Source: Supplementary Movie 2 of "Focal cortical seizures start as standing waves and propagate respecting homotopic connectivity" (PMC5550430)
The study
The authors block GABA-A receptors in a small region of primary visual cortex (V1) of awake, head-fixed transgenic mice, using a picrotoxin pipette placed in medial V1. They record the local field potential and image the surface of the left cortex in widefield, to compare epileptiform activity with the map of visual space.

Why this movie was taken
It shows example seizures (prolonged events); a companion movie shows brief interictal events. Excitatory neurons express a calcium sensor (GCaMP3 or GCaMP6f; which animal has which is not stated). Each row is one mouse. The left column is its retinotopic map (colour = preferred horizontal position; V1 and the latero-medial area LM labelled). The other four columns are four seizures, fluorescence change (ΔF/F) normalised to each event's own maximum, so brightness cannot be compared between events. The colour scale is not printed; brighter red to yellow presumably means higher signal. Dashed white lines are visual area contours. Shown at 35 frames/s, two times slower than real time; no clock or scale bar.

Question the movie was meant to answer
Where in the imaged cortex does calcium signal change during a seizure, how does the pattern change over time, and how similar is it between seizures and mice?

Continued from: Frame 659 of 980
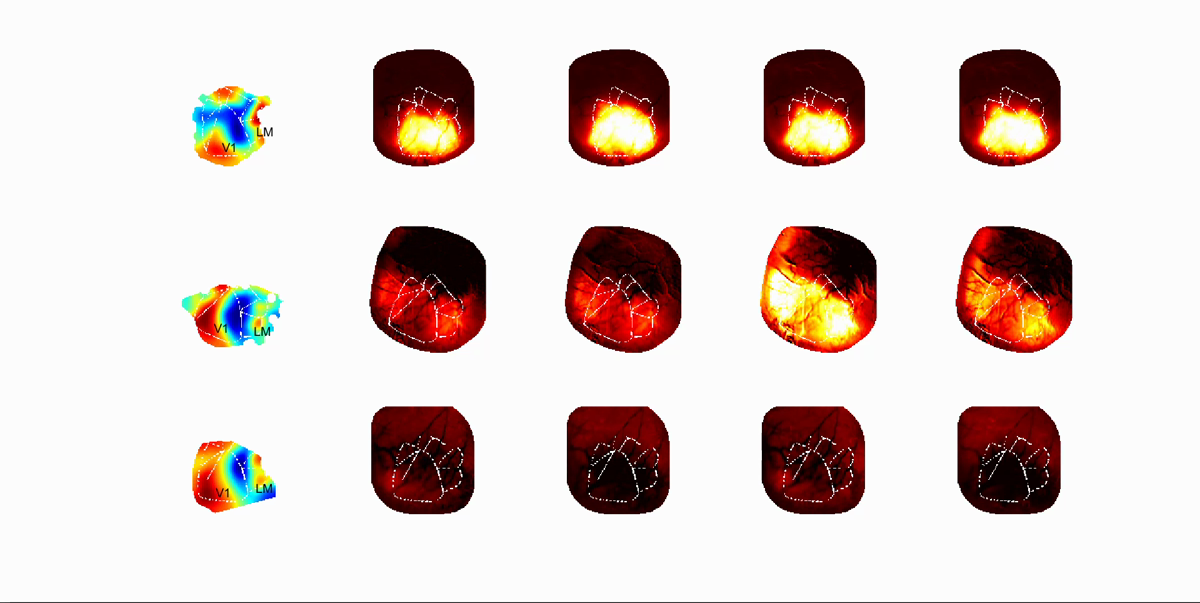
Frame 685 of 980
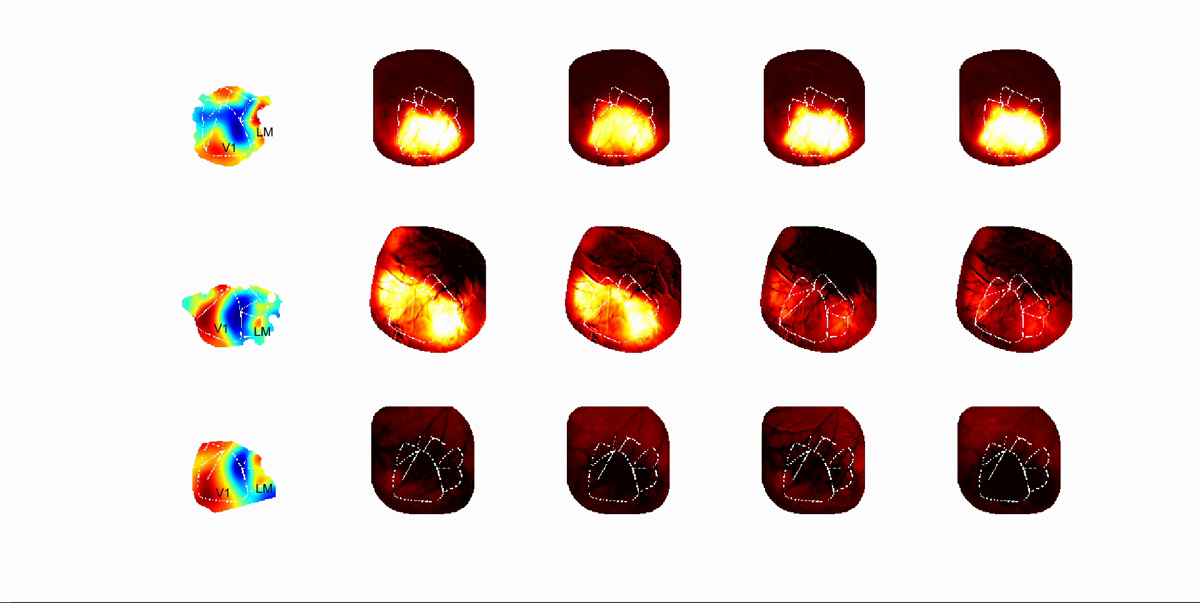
Neurons in the second mouse's first and second events now fire another shared burst, so their earlier dimming was a pause. In the first event, medial cortex, central V1, the strip and LM go from dim to bright within about 0.13 s of real time; the second follows slightly later. In that second burst, central V1, the original focus, the strip and LM rise within the same 30 ms step, and the patch at V1's medial border follows about 10 ms later, less than one sampled step. The whole network therefore ignites almost at once, and neither V1 nor LM clearly leads.

After the first event's peak, central V1 and medial cortex lose a similar share of their signal together. LM seems to hold on longer because it is above the top of the display scale, so this does not show longer firing there.

The second mouse's third and fourth events fade. The third mouse stays silent, supporting termination. The first mouse's bursts continue, now at roughly 6–8 per second, with gaps starting to deepen in its second event.

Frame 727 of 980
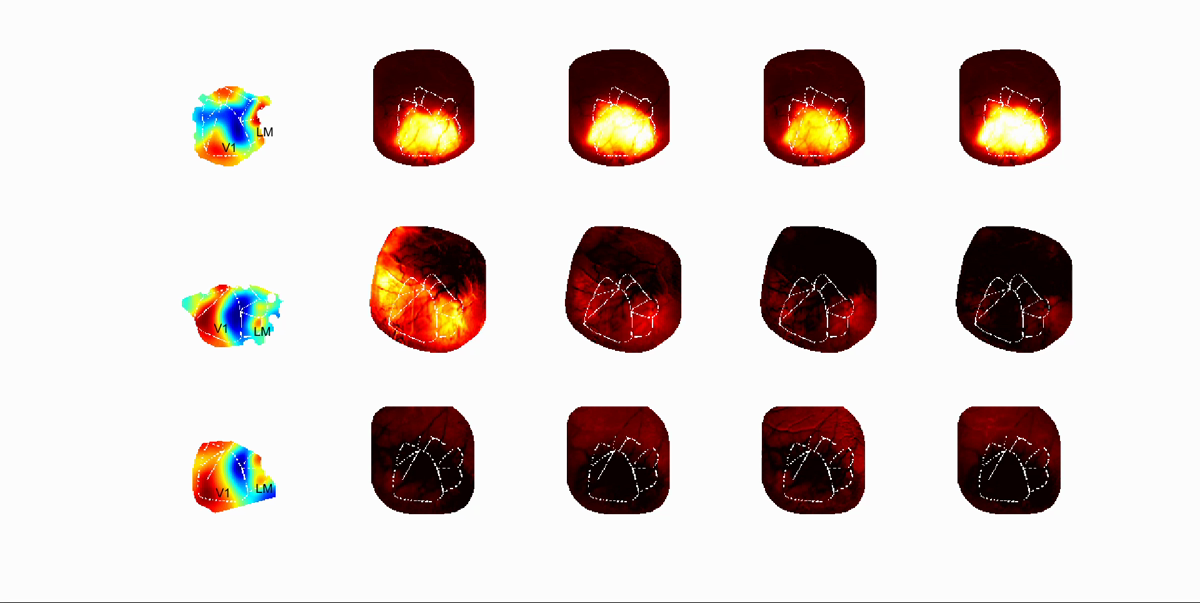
Neurons in the second mouse's seizures are failing to re-ignite one event after another, while the first mouse's rhythm slows and its pauses deepen. In the second mouse's second event, V1, the border strip and LM dim, fire one more shared burst within about 0.1 s of real time, then fade together over the next 0.3 s. Its third and fourth events produce no new burst for more than 0.6 s and have probably ended. Their last faint glow lies laterally around LM, whereas the third mouse's lay on V1's medial border, so the last tissue to dim differs between animals. The first event keeps bursting about four times per second, and signal spreads forward along medial cortex, well in front of V1.

In the first mouse's second and third events, the whole active territory dips deeply and recovers within about 0.1 s, and the intervals between such bursts have lengthened to about a quarter of a second. Its focus, once the brightest site, is now dimmer than central V1, the strip and LM, so the seizure has outgrown its origin.

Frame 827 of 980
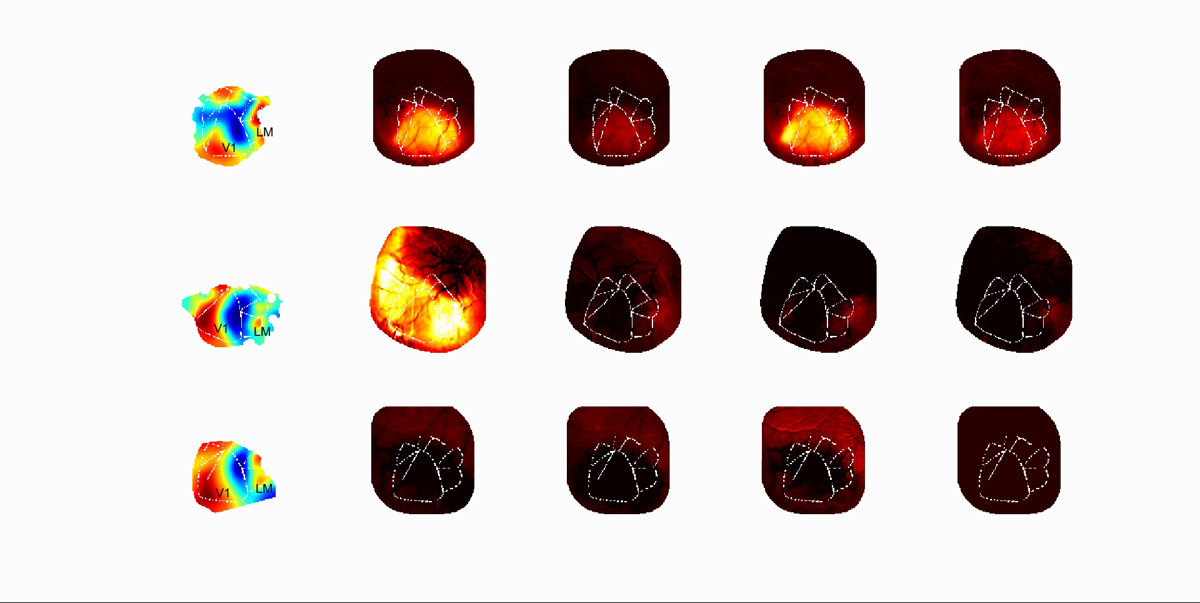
Neurons in the first mouse now stop firing in two seizures, while medial cortex joins the second mouse's first seizure more strongly. In the first mouse's second event, V1 and LM fade together after a final burst, falling steeply within about 0.5 s of real time and then slowly, without a visible re-ignition. The fourth follows about 0.5 s later. The first and third events are in gaps between bursts, and their gaps are lengthening. So even similar foci in one animal stop at different times.

In the second mouse's first event, over 1.4 s, bursts in medial cortex far in front of V1 roughly double in height while V1's and LM's bursts hold or shrink slightly; anterolateral cortex stays dark. Such selective spread suggests recruitment through connected midline areas, perhaps retrosplenial and cingulate cortex, with local spread also possible.

Its other events stay quiet, strengthening the case for termination. V1 in the third mouse's third event remains dark while anterior cortex brightens, fitting post-seizure silence or blood absorption; its fourth event flattens uniformly, probably a clip ending.

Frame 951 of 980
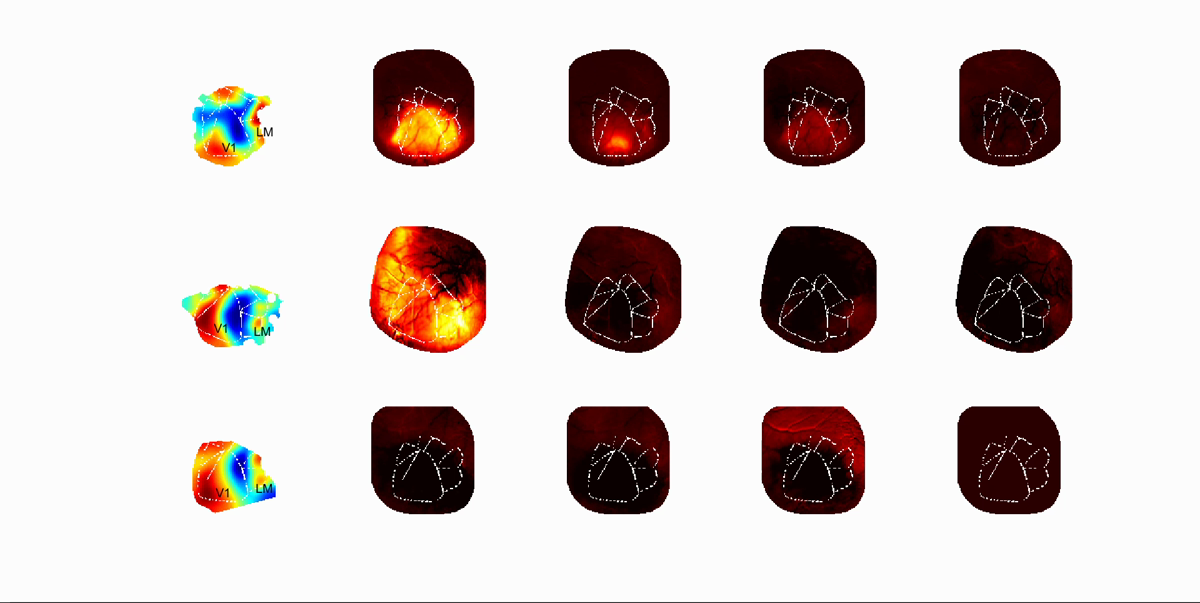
Disinhibited neurons regain the ability to fire together soon after a seizure, and strong signal then appears only at the focus. In the second mouse's fourth event, after about 3 s of near-silence, medial V1 and tissue across its medial border discharge once, then fade within about 0.3 s. LM brightens faintly with it, about as much as in this event's opening discharge. In the first mouse's second event, a small patch reappears at the original posterior V1 site, again with a faint separate patch in LM. So V1 still drives LM after a seizure, but one burst is probably too brief to recruit it fully. I cannot tell whether these are interictal-type discharges or new seizures.

The first mouse's third seizure stops across V1 and LM, dropping steeply within about 0.3 s and then slowly, while its fourth stays quiet. Its first event now bursts about three times per second, with V1 and LM dimming and re-igniting together. The second mouse's first event also bursts with deeper gaps, at times strongest in medial cortex in front of V1, but still spares anterolateral cortex. The third mouse stays silent.

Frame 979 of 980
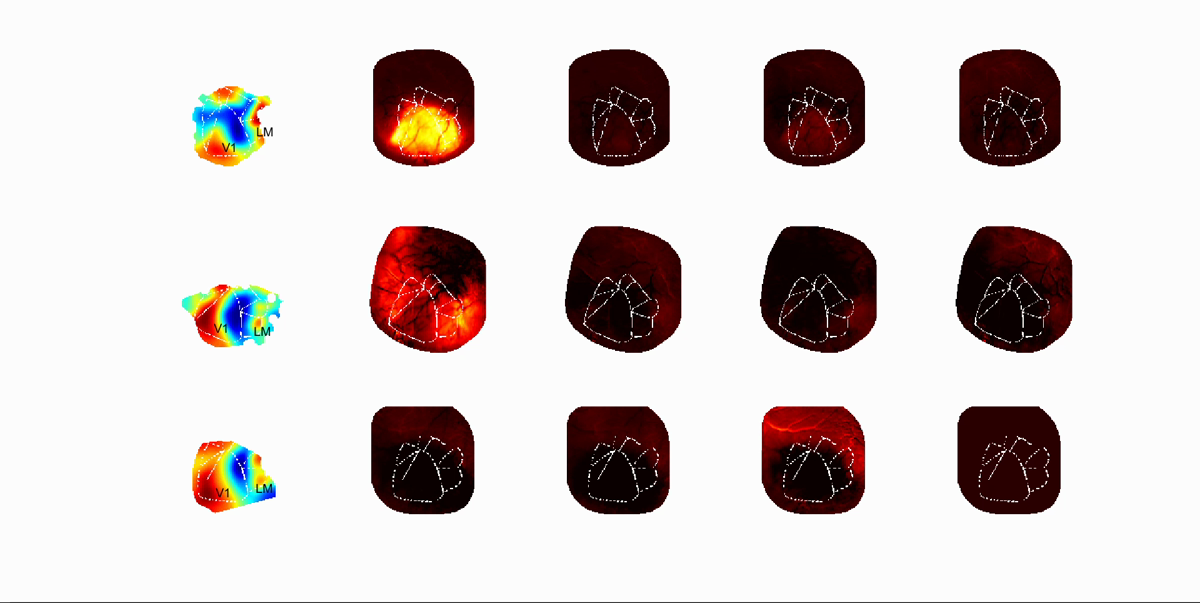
A recovered focus fires once, whereas a network still seizing re-ignites as a whole. In the first mouse's second event, the reappeared posterior V1 patch and its faint LM partner fade within about 0.25 s of real time without repeating, so it looks like an interictal-type discharge rather than a new seizure. In this mouse's first event, V1 and LM dim, then brighten together in under 0.1 s. The rise begins slightly earlier in central and lateral V1 than in the original focus or LM, by roughly 10 ms, as in its two preceding bursts. Late bursts may therefore not start at the focus, although this lead is shorter than the time between sampled frames.

In the second mouse's first event, V1, medial cortex and LM partly recover, then drop together over about 0.13 s, with LM still strongest. Given earlier pauses, this may not be the end. Anterolateral cortex remains dark, so even this widest seizure is selective.

The other seizures stay quiet. In the third mouse's third event, anterior cortex brightens while V1 stays dark, possibly from behaviour-related activity or movement. The movie ends with two seizures unresolved, so their durations are unknown.

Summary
Excitatory neurons in V1 excite each other and project to LM, while GABA-A inhibition normally keeps this brief. With inhibition blocked in medial V1, all twelve events ignited there or just across its border at about 1.0 s of real time (frames 69–73), within tens of milliseconds, and LM brightened faintly with that first discharge, clearest in the first mouse. The focus then fired rhythmically, at about 8–9 bursts per second in the first mouse and 10–11 in the others, with V1 and LM nearly synchronous. LM grew into a second focus by 4.4–5.5 s (frames 311–385) in the first two mice, probably through V1 axons, and the strip between filled later. In the third mouse, activity spread broadly into LM and a patch on V1's medial border became brightest. Late in each completed seizure, bursts slowed and pauses deepened, perhaps through potassium currents or synaptic depression. Last bursts came at 6.6–8.7 s in the third mouse, 9.5–10.0 s in three of the second mouse's events and 10.7–12.7 s in three of the first mouse's. Two seizures remained unresolved at 14 s.

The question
Signal changes first in posterior or medial V1, then in LM and across more of V1, sometimes extending into medial cortex; anterolateral cortex is largely spared (frames 69–73, 197, 311, 385, 827). The pattern runs from focal discharge to fast rhythm, growth of LM, filling of the strip, slow shared bursts and near-joint termination. Spread follows the displayed maps: the LM patch lies where horizontal preference is closest to that of the focus, and the late-filling strip and the third mouse's anterior V1 prefer the opposite end. Within a mouse, initiation sites and territories are similar, but duration varies. Between mice, the V1-to-LM sequence recurs, while focus position, the V1–LM gap and medial spread differ. Each event is normalised separately, so strengths cannot be compared, and neither the LFP nor the pipette position is shown.

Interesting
First, V1 and LM oscillate within about 10 ms of each other while the active territory takes seconds to grow. Fast rhythm and slow recruitment are thus separate processes, and slow failure of inhibition might set the second. The synchrony is clear; the cause is a guess. Record interneurons in LM and the strip as they fill.

Second, some late bursts begin slightly earlier in central, lateral or anterior V1 than at the original focus (first mouse's first event, frame 979; third mouse's last bursts, before frame 633). The seizing network might no longer need its origin to start each burst. The leads of roughly 10–15 ms are below the sampled interval, so confidence is low. Faster imaging, or silencing the focus late in a seizure, would test this.

Third, after seizures end, the focus can discharge once and still brighten LM faintly (frame 951), as in the opening discharge. V1-to-LM drive therefore survives the seizure, but one burst does not sustain LM. Confidence is moderate. In the third mouse, V1 instead stays darker than surrounding cortex (frames 685 and 979), which could be silence or blood absorption. Stimulate V1 after seizures while recording LM spikes and blood volume.

